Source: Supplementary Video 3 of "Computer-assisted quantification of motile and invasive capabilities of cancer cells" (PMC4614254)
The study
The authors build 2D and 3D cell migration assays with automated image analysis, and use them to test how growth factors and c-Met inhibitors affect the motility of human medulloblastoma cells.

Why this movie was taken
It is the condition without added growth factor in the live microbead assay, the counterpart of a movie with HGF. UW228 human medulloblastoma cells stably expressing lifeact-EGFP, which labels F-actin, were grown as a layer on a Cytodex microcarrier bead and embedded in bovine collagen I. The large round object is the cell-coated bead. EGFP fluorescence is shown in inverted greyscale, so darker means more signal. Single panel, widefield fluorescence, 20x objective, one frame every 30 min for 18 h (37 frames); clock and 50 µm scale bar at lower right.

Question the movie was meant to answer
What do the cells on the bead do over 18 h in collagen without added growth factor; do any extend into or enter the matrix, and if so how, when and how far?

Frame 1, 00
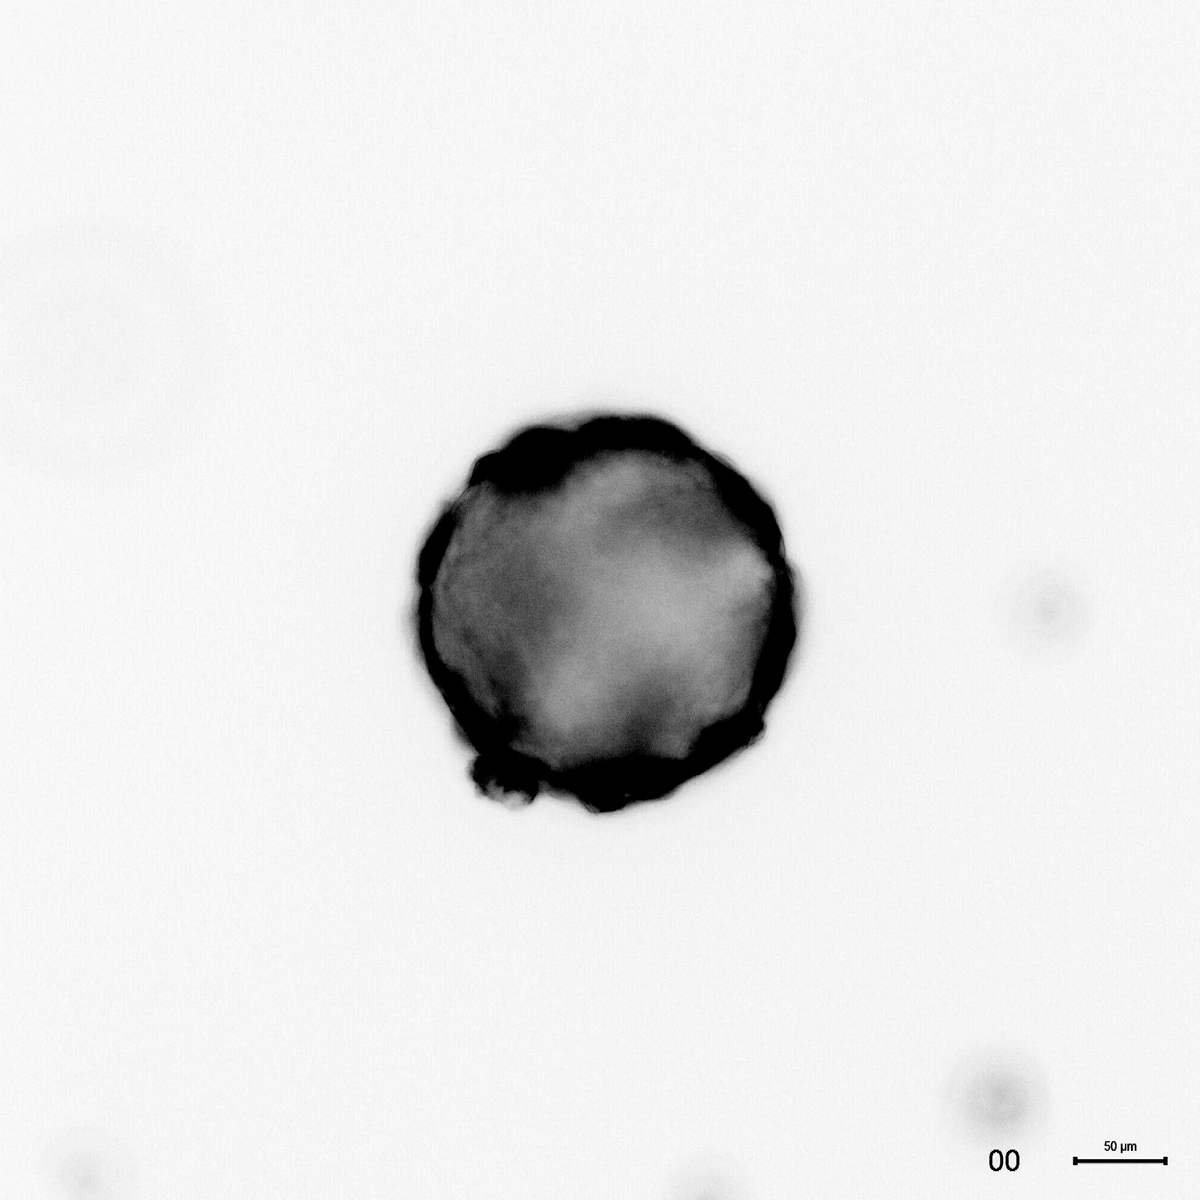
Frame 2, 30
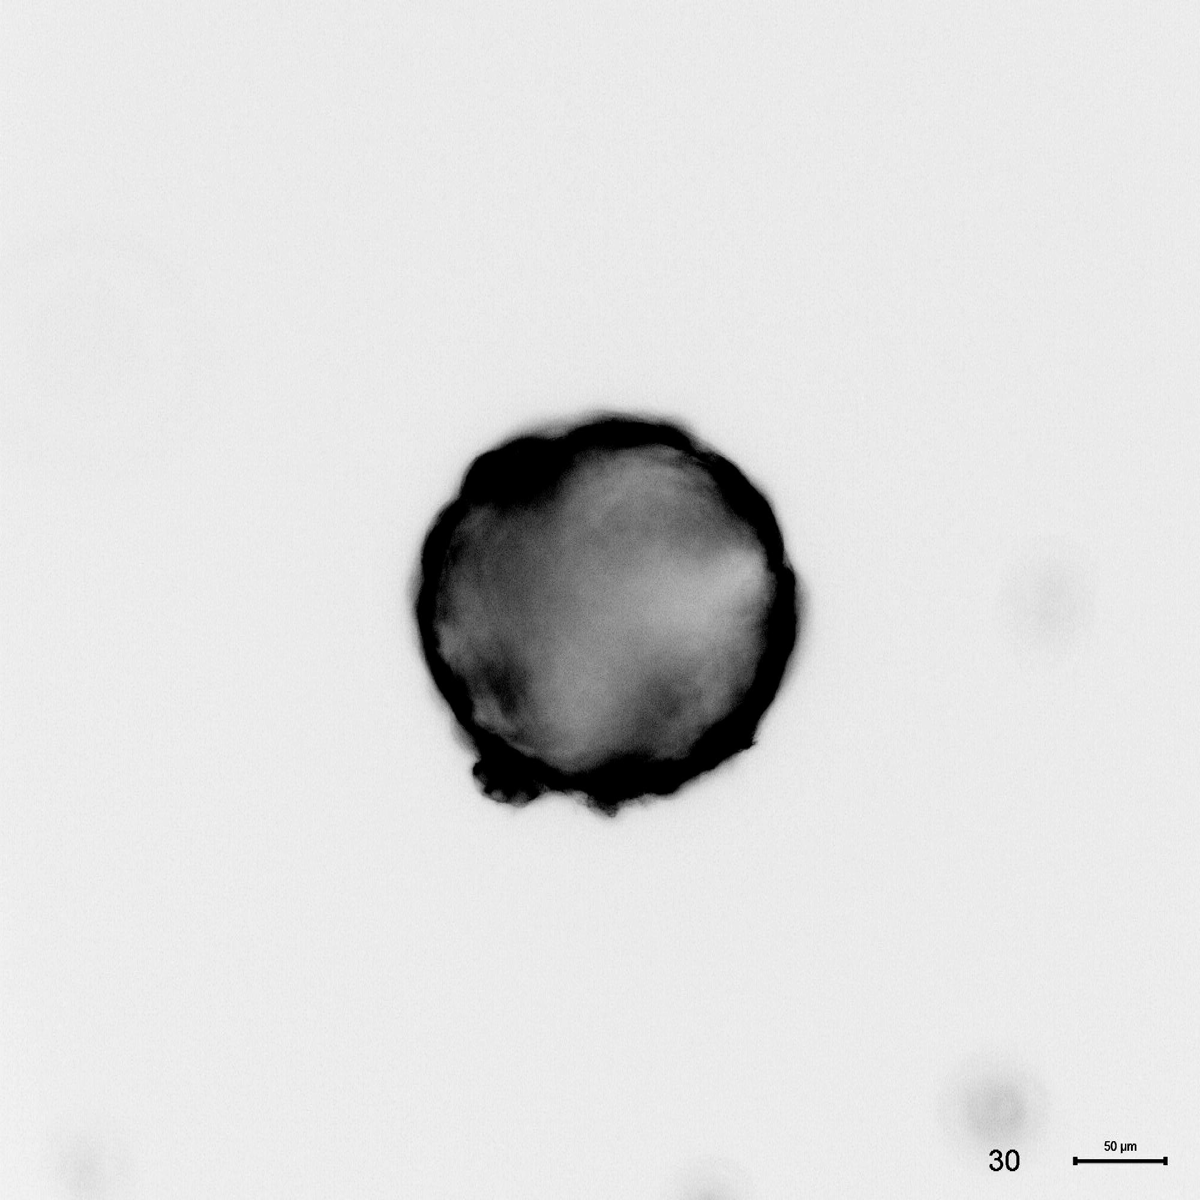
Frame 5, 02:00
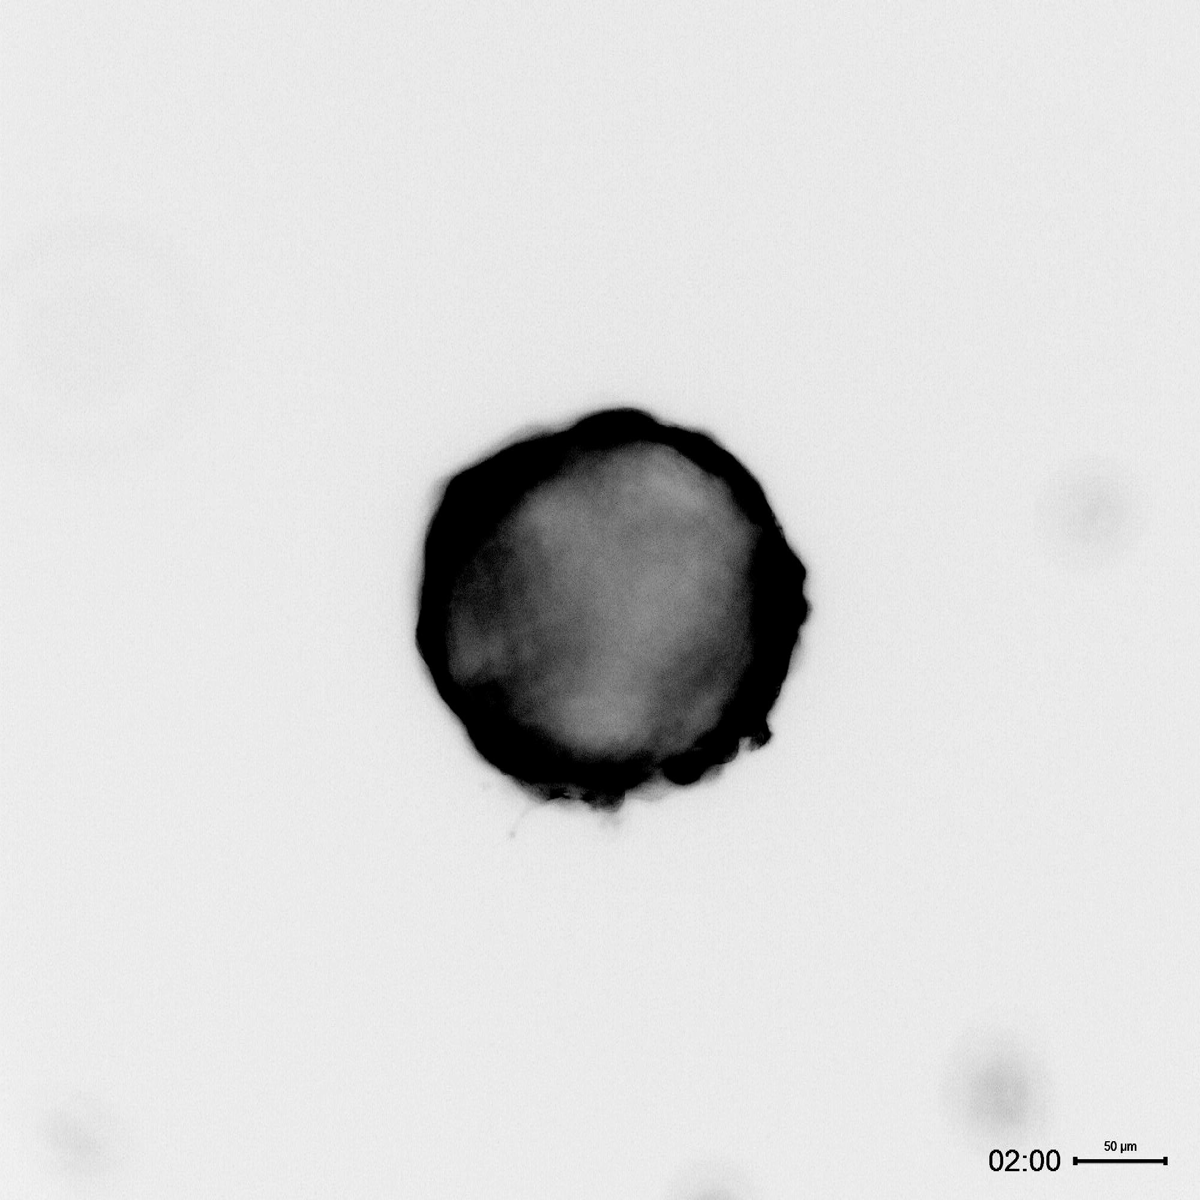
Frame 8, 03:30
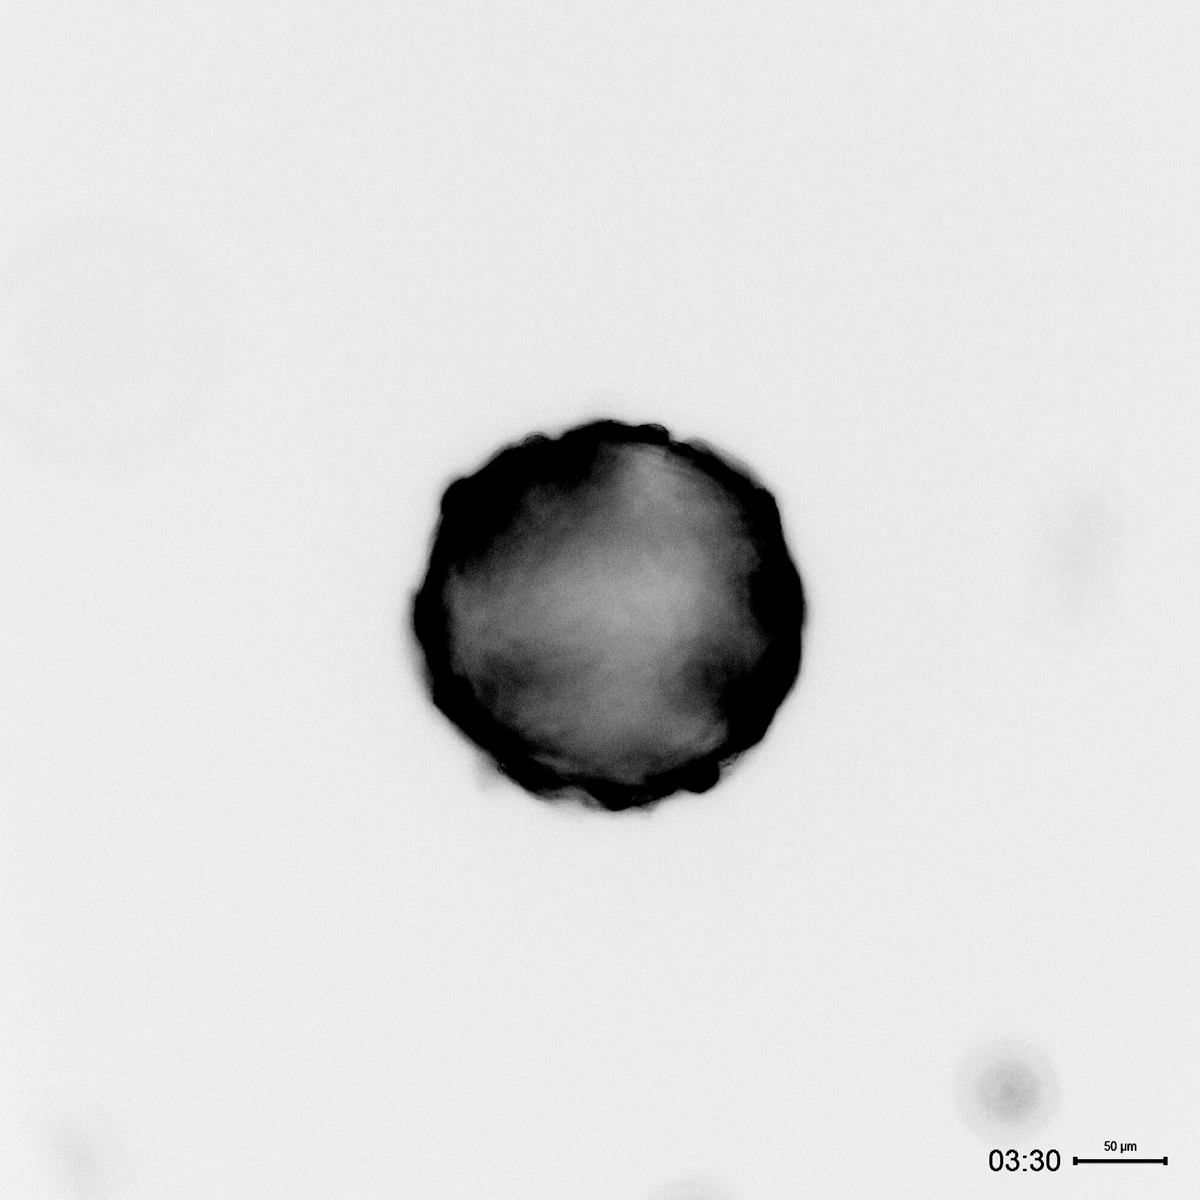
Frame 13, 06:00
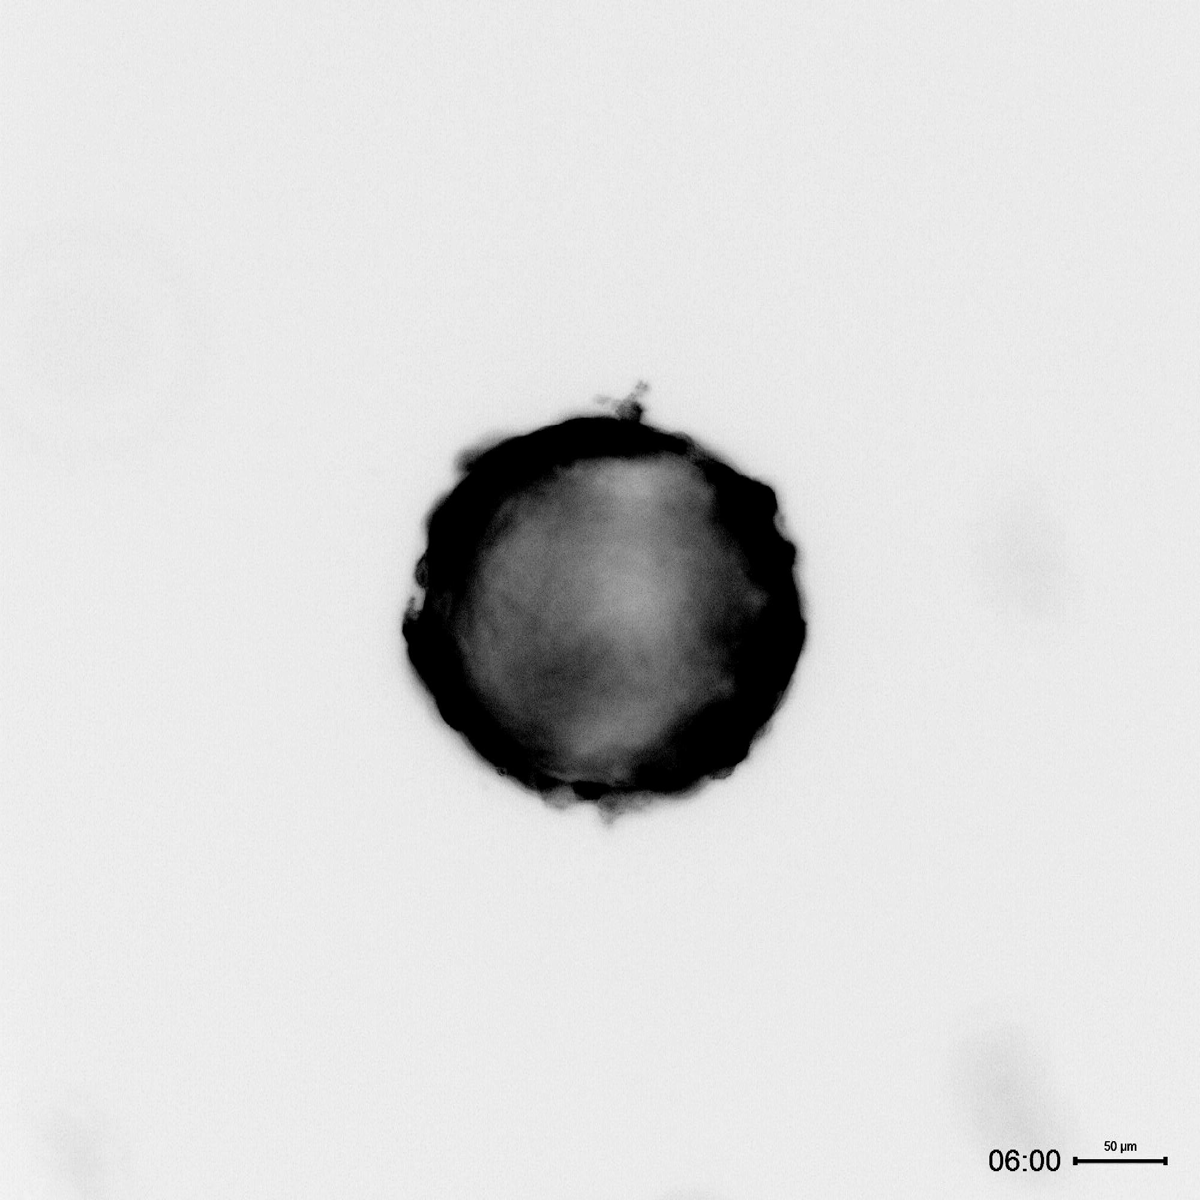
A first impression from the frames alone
A probable off-bead cell shuttles and changes shape while the bead layer fails to leave. Seen in frames: the blurred object is compact at the start, drifts upward by roughly 40 µm between about 01:00 and 02:00, elongates by 03:30-04:30, then returns by 07:30. It elongates again at intervals (clear at 14:00-14:30 and 16:00-17:00) and is compact and sharper at 18:00. The other blurred spots and the bead do not make this move, so stage drift does not explain it. Inference: this may be a single UW228 cell already free of the bead and motile without added HGF. If so, the limiting step without growth factor would be leaving the bead and its neighbours, not moving in the surrounding material. The earlier notes treated these spots only as background. Identity and depth are uncertain, and the cell could be crawling on glass or a gel surface. Distances are estimates by eye.

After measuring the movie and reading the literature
A stray tumour cell wanders beside the bead
In the one movie of this cell line without added growth factor, one of three trackable blurred objects off the bead, probably a stray tumour cell present from the start, stretches, rounds up and wanders over an 80 µm range in 18 hours, but its depth and the surface it moves on cannot be determined.

What this movie cannot decide comes first. There is no depth information, collagen image or identity marker, and no second UW228 control, so whether the object is a cell inside the gel, and whether leaving the bead is the limiting step, are untested.

What is seen is solid but small: one of three tracked off-bead objects, in one movie. The blurred object right of the bead rises about 50 µm between 01:00 and 02:00, returns, passes its starting level by 07:30, and ends 10 µm from where it began after a path of about 405 µm. It alternates between round (aspect ratio 1.0-1.1) and stretched (up to 1.9), at times with a body and one-sided fan. Noise would shift its centre by under 0.3 µm; the bead and a distant ring moved about 3 µm during the first excursion.

One part of the first reading was wrong. The other blurs are not inert: they lengthen, turn and creep, at about 9 µm/h against 22 µm/h.

The simplest explanation is a stray live UW228 cell, already off the bead before imaging. This is inference. In support, a lone cell beside the HGF-treated UW228 bead, in focus with that bead, also starts round, elongates, travels about 54 µm and partly returns. It averages 14.6 µm/h, against 27.8 for our object over the same frames, so this single pair gives no sign that stray cells need HGF to move; but they differ in focus and perhaps in substrate.

Several measurements count against a cell crawling in collagen. Three off-bead objects have similar blur, as a shared dish floor would give. The speed is above the 3-6 µm/h reported for breast cancer cells in collagen. Steps lack persistence, and alignment of shape with movement is not significant. Floating debris is less likely, because the long axis stays steady for hours.

The larger idea is not new. The source says bead adhesion raises the UW228 threshold for detachment and dissemination. The same laboratory reported that HGF doubles the speed of single UW228 cells on flat surfaces, so movement itself also responds. The bead layer here is not static either: its reach grows from 19 to 68 µm. Untreated UW228 beads show off-bead cells in Figs 3F, 4E and S3E, none linked to this object. The practical residue is a caution: the counting rule removes only clusters touching the bead, so cells that never left one could be counted; how much this matters was not measured.

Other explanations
1. Cell crawling on dish glass or a gel surface. For: similar blur size; speed above 3-6 µm/h reported for breast cancer cells in collagen and above the one in-focus HGF cell; the source says these cells migrate spontaneously on stiff substrates. Against: nothing direct. About 45%.

2. Cell embedded in collagen. For: gel preparation; slow neighbours; the HGF stray cell shows crawling at bead depth. Against: speed; no depth. About 38%.

3. Debris or a cell floating or tumbling in a fluid pocket. For: uncorrelated steps; MSD 182 µm² at 30 min is close to a Stokes-Einstein estimate for a 10 µm radius sphere in medium (my calculation). Against: asymmetrical body, axis steady for about 4 h, no common flow. About 12%.

4. Two objects at different depths overlapping: ring plus second lobe in frames 29-32. About 3%.

5. Drift, focus or noise: movement far exceeds each and is mainly vertical where a magnification change would act horizontally (inference). About 2%.

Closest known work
Nearest: PMC4302160 (opened). Same laboratory, DAOY and UW228. Single-cell speed with and without HGF on flat surfaces; HGF doubles it; JNK inhibition slows UW228 without HGF, so unstimulated UW228 already move. It attributes HGF-driven dissemination to faster single-cell motility, which argues against escape as the only limiting step. Differs: 2D for speed; no stray cells beside beads.
PMC4614254 (source, opened): bead adhesion and detachment threshold proposed for UW228; stray cell undescribed.
PMC5304230 (opened): melanoma spheroids in collagen, acid pH lowers migration but raises single-cell detachment; the two are separable. Different cells and cue.
PMC6190366 (opened): breast cancer cells in collagen microtissues, 3-6 µm/h.
PMC5955425 (opened): MAP4K4/c-Met in DAOY and UW228; passages read do not compare escape with motility.
PMC13035958 (opened): UW228 time-lapse for cell fate, not migration.
Openings only: PMC4673294, PMC3137636.
Left as new: only the track of one unidentified stray object in this movie.

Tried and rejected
Noise, drift and focus as cause of the main move: rejected.
Shared flow: step correlations weak.
Axis-movement coupling: not significant by permutation, p 0.07-0.11.
Persistence: none, lag-1 0.04.
Depth from blur: radii similar but objective NA unknown, no depth claimed.
Far-ring registration: wanders -11 to +10 µm in late frames where the bead moves at most about 5 µm; faint target, late values not trusted.
HGF comparison cell: tracking failed in checks (jumped to the bead, no detection, crop too narrow); fixed in a check, whose overlay follows the cell for 16 frames. Result does not show HGF speeding up stray cells: 14.6 against 27.8 µm/h, one object each, different focus.
A check scale: wrong, replaced by a check.
Oscillating 3D migration literature: two searches gave no usable open paper.

